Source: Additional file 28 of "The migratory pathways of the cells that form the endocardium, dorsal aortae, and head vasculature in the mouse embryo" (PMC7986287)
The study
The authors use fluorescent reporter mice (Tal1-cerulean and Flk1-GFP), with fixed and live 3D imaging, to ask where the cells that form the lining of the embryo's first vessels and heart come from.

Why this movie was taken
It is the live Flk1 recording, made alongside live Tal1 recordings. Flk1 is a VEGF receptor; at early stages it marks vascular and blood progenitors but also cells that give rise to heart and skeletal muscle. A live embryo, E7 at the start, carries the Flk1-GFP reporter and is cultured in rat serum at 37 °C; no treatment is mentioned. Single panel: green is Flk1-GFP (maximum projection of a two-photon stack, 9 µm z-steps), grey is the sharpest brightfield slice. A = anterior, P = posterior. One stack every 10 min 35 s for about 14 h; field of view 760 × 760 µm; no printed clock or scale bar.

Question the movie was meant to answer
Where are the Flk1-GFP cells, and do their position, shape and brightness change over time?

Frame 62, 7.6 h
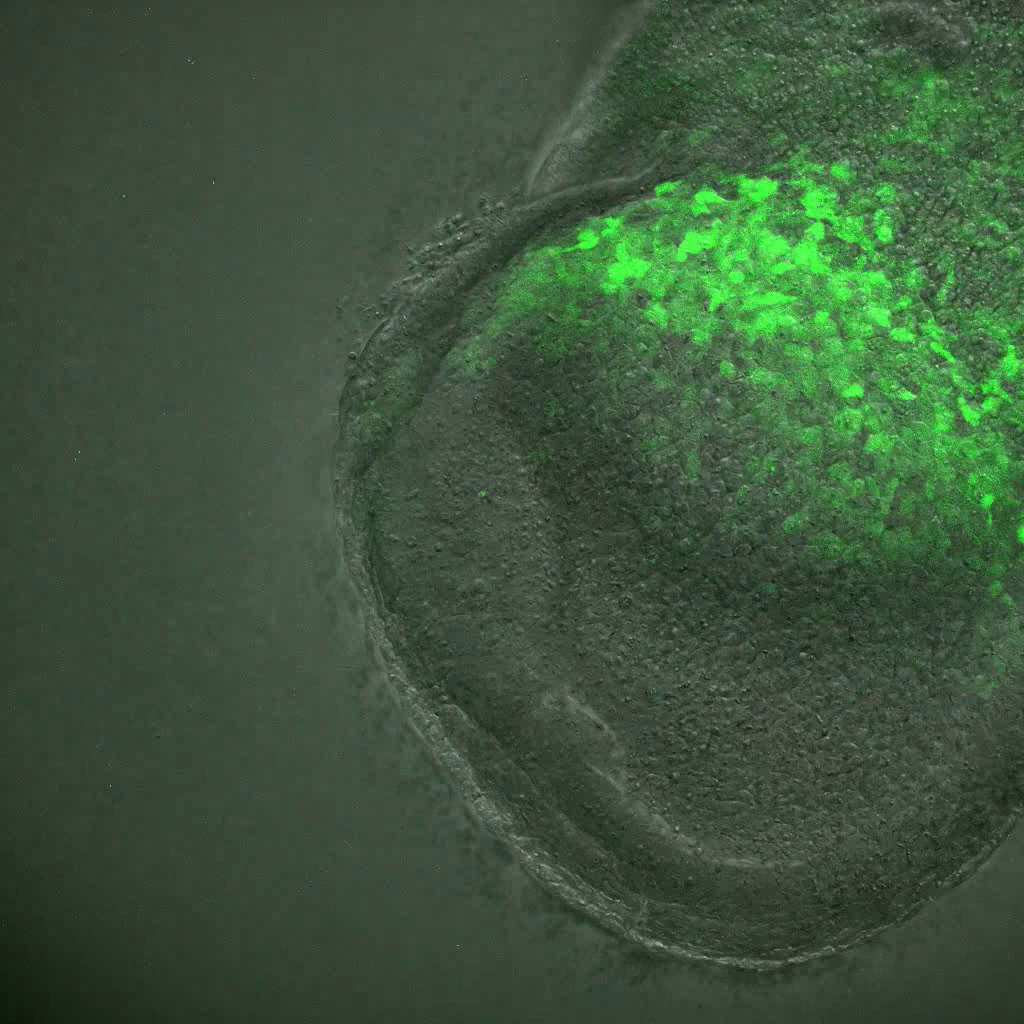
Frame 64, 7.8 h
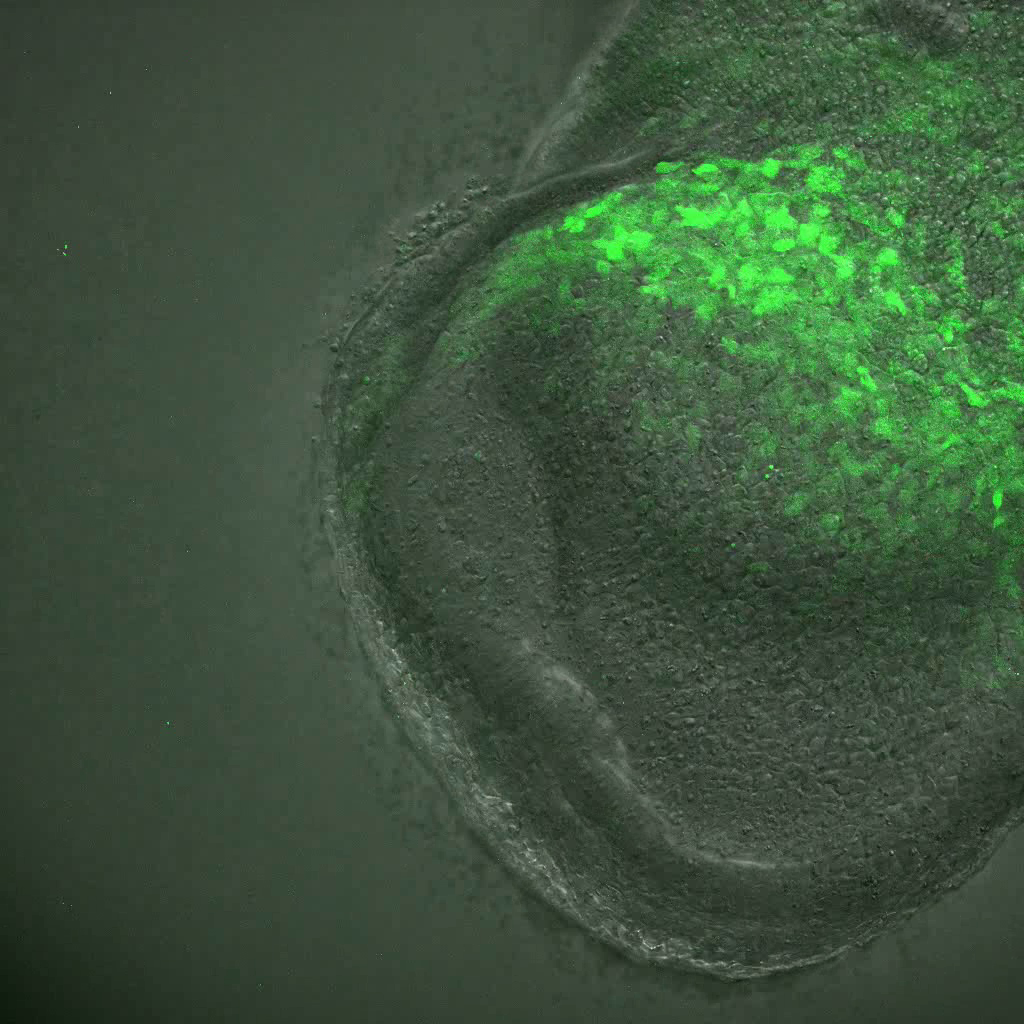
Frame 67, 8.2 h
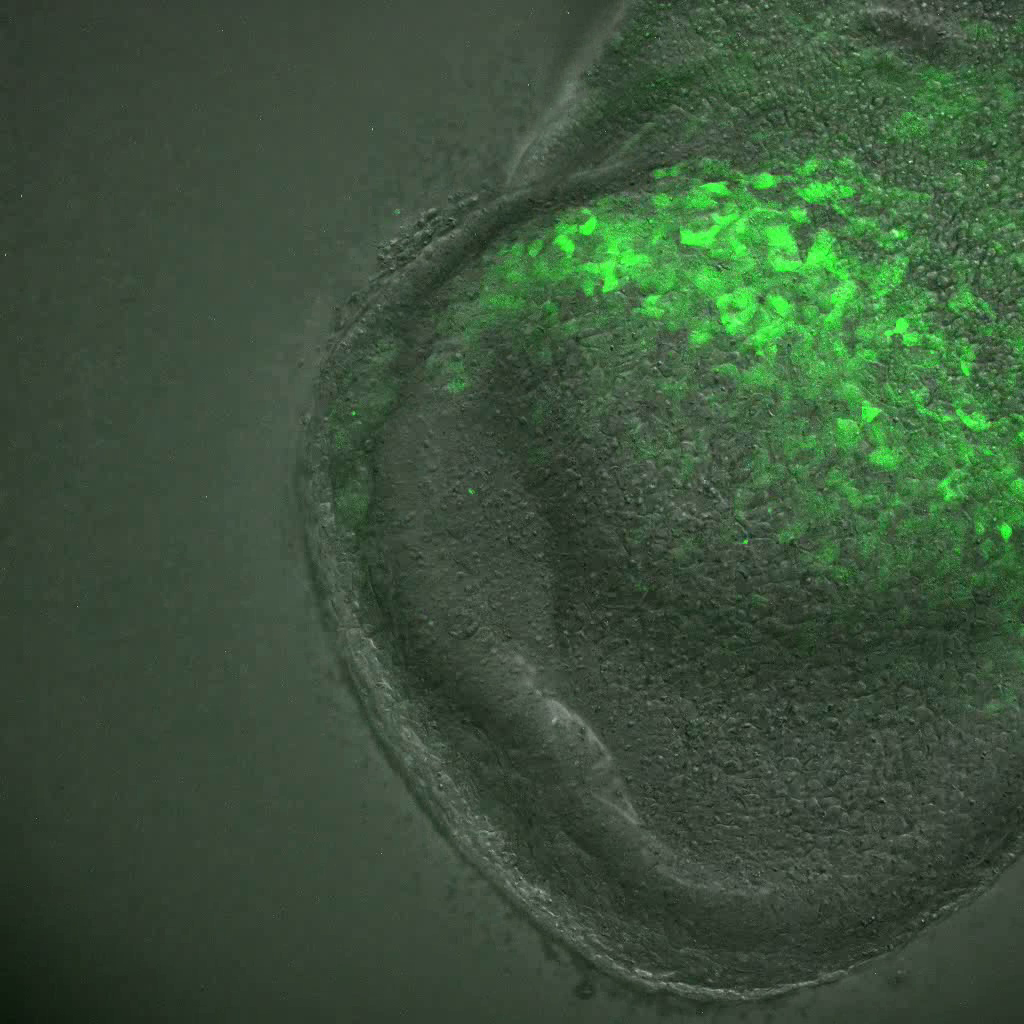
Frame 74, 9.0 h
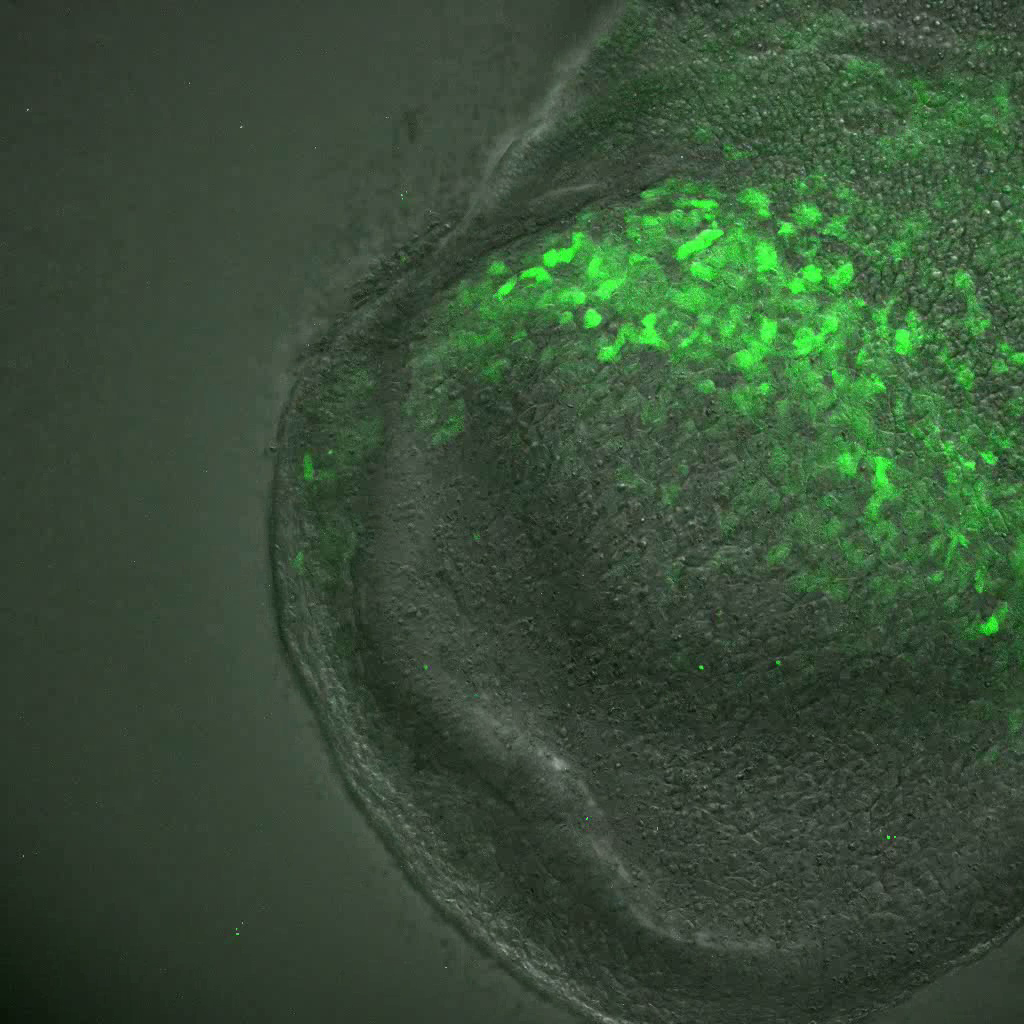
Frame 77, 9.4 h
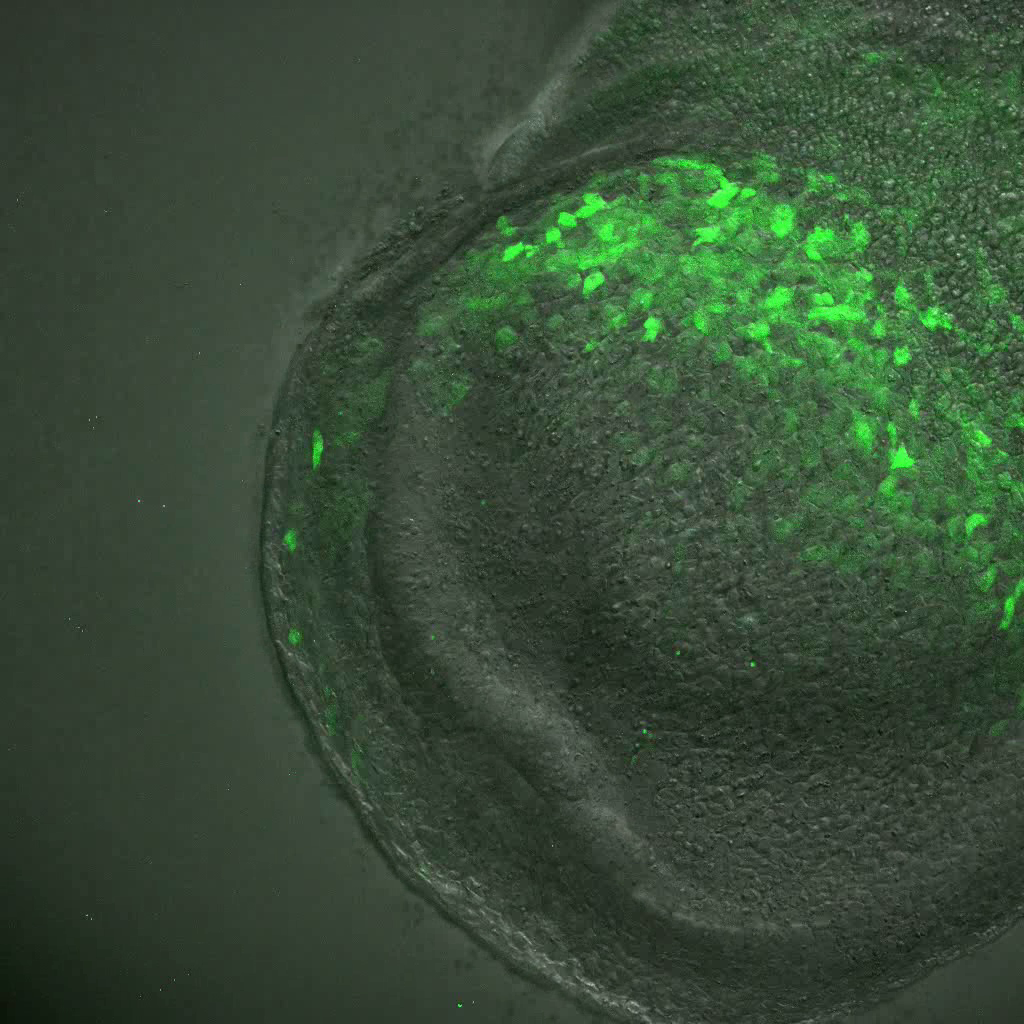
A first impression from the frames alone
A graded positive field splits into very bright separate cells and a dim background. Seen: at 1-4 h many neighbouring cells share similar intermediate signal. From about 5.6 h, and clearly after 9 h, a minority are near the display ceiling, with angular or branched outlines, among cells that stay dim. Shape and brightness diverge together. Inference: this may be a progressive choice of endothelial precursors from a broader Flk1-low population, with Flk1-low cells keeping other fates. It could also reflect bright cells moving to a shallower layer than dim cells.

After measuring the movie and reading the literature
Bright vessel-like cells scatter through a smooth field
In one live mouse embryo, a smooth patch of cells carrying a vessel-cell marker turns into scattered very bright, angular cells among dim ones; the source paper already describes this as vessel precursors raising the marker while other cells lose it.

Three things the claim needs could not be shown. Depth-corrected single-cell histograms need the raw stack. Fate divergence needs lineages and a second marker. Fading of dim cells was tested and not established: dim spots keep their brightness, the fall in signal between bright cells is confounded by spreading, and tissue points followed by brightfield flow fade only in part.

What is seen, in one embryo, is a change of pattern. Flk1-GFP first forms a field in which a cell-sized spot resembles its neighbours; in all 18 stacks of frames 36-61 the correlation is 0.67-0.81. In all 21 stacks from frame 86 it is 0.19-0.48. Local variation rises and signal autocorrelation falls, and moderate blurring of late frames does not restore smoothness, so sharper focus alone is not the reason. Bright cells late in the movie are visibly angular or forked, though solidity barely changes.

Counting changes the story. Bright spots rise from 90 of 2,033 before frame 36 to 519 of 2,266 by frames 36-61, then hold at 22-24% to the end. In the frames named by the first reader, cells are therefore not increasingly becoming bright; bright cells are becoming interspersed. There is no reliable bimodal distribution, as the upper bump lies at the display ceiling. Bright and dim spots also moved at the same residual speed, by a weak tracker.

The likeliest account is that endothelial precursors raise Flk1 early and then disperse from other mesoderm. Identity is inferred from shape, position and the paper's transcript map, where strong Flk1 falls in the Tal1 cluster. Dispersal of already unequal cells is a serious rival, because a fixed E7 embryo already has bright and dim neighbours. A depth effect is less likely: edge sharpness was unrelated to brightness at three of four later time points, weakly related at the last, and both classes lie together in the edge-on margin. Fixed embryos did not reproduce the trend.

The main point is already in the source paper, which states that migrating cells increase Flk1 while others decline, and circles three of each in Fig. 4C from this very movie. Etv2 threshold and Etv2-to-Kdr studies offer an ordinary mechanism, untested here. What remains is a small quantitative note, that brightening comes hours before intermixing, from one embryo.

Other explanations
1) Dispersal of already different cells, no expression change during frames 62-102 (0.2 alone; certainly contributes). For: bright fraction constant at 22-24%, positive area grows 95,000 (f10) to 287,000 px (f112), fixed E7 already uneven. Against: does not explain the earlier 4% to 23% rise.
2) Bright cells merely shallower (0.1). For: projection, 9 um steps, no depth; a field-wide sharpness index rises 0.08 to 0.15; at f112 sharper edges go weakly with brightness (rho 0.19, p=0.006, n=210). Against: no such link at f62, f86, f97 (rho -0.12, 0.07, 0.08), and bright and dim cells sit together in the edge-on margin and rotating fixed views. The decisive depth test needs the raw stack and cannot be run.
3) Clipping making a false second class: correct for the histogram; cannot create the spatial change.
4) Gain rise or less overlying tissue at 4-6 h could lift cells over a fixed threshold (0.05 as main cause): the 10th percentile spot did not rise, but it sits near the detection limit, so not excluded.
5) Mitotic rounding: some round bright cells, but forked ones are not explained.

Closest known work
PMC7986287 (opened): nearest; same movie, finding and endothelial reading. Left over: the counts and the timing.
PMC3501484 (passages read): Etv2-EYFP in a subset of Flk1-positive embryonic cells, E6.5-6.75; fixed sections.
PMC5599515 (passages read): haemangiogenic fate within FLK1+ mesoderm needs threshold Etv2; Scl-GFP becomes bimodal; ES cells, flow cytometry.
PMC9203129 (passages read): Etv2 directly regulates Kdr (Flk1); no live imaging.
PMC12170898 (passages read): live tracking; spindle-shaped endothelial-like cells speed up; no Flk1 level in the passages.

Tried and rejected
Bimodality tests: inconclusive because of clipping. First tracking used duplicate frames and a brightness cost: discarded; redone on unique stacks, too short for lineage. Fixed distal window: off the signal. Between-cell fading: confounded by the growing area. Flow-carried tissue points: mixed result, flow match only 0.60. Neighbour metric on fixed embryos: no stage trend. Solidity: too noisy. Searches listed no other live Flk1-GFP high/low study.

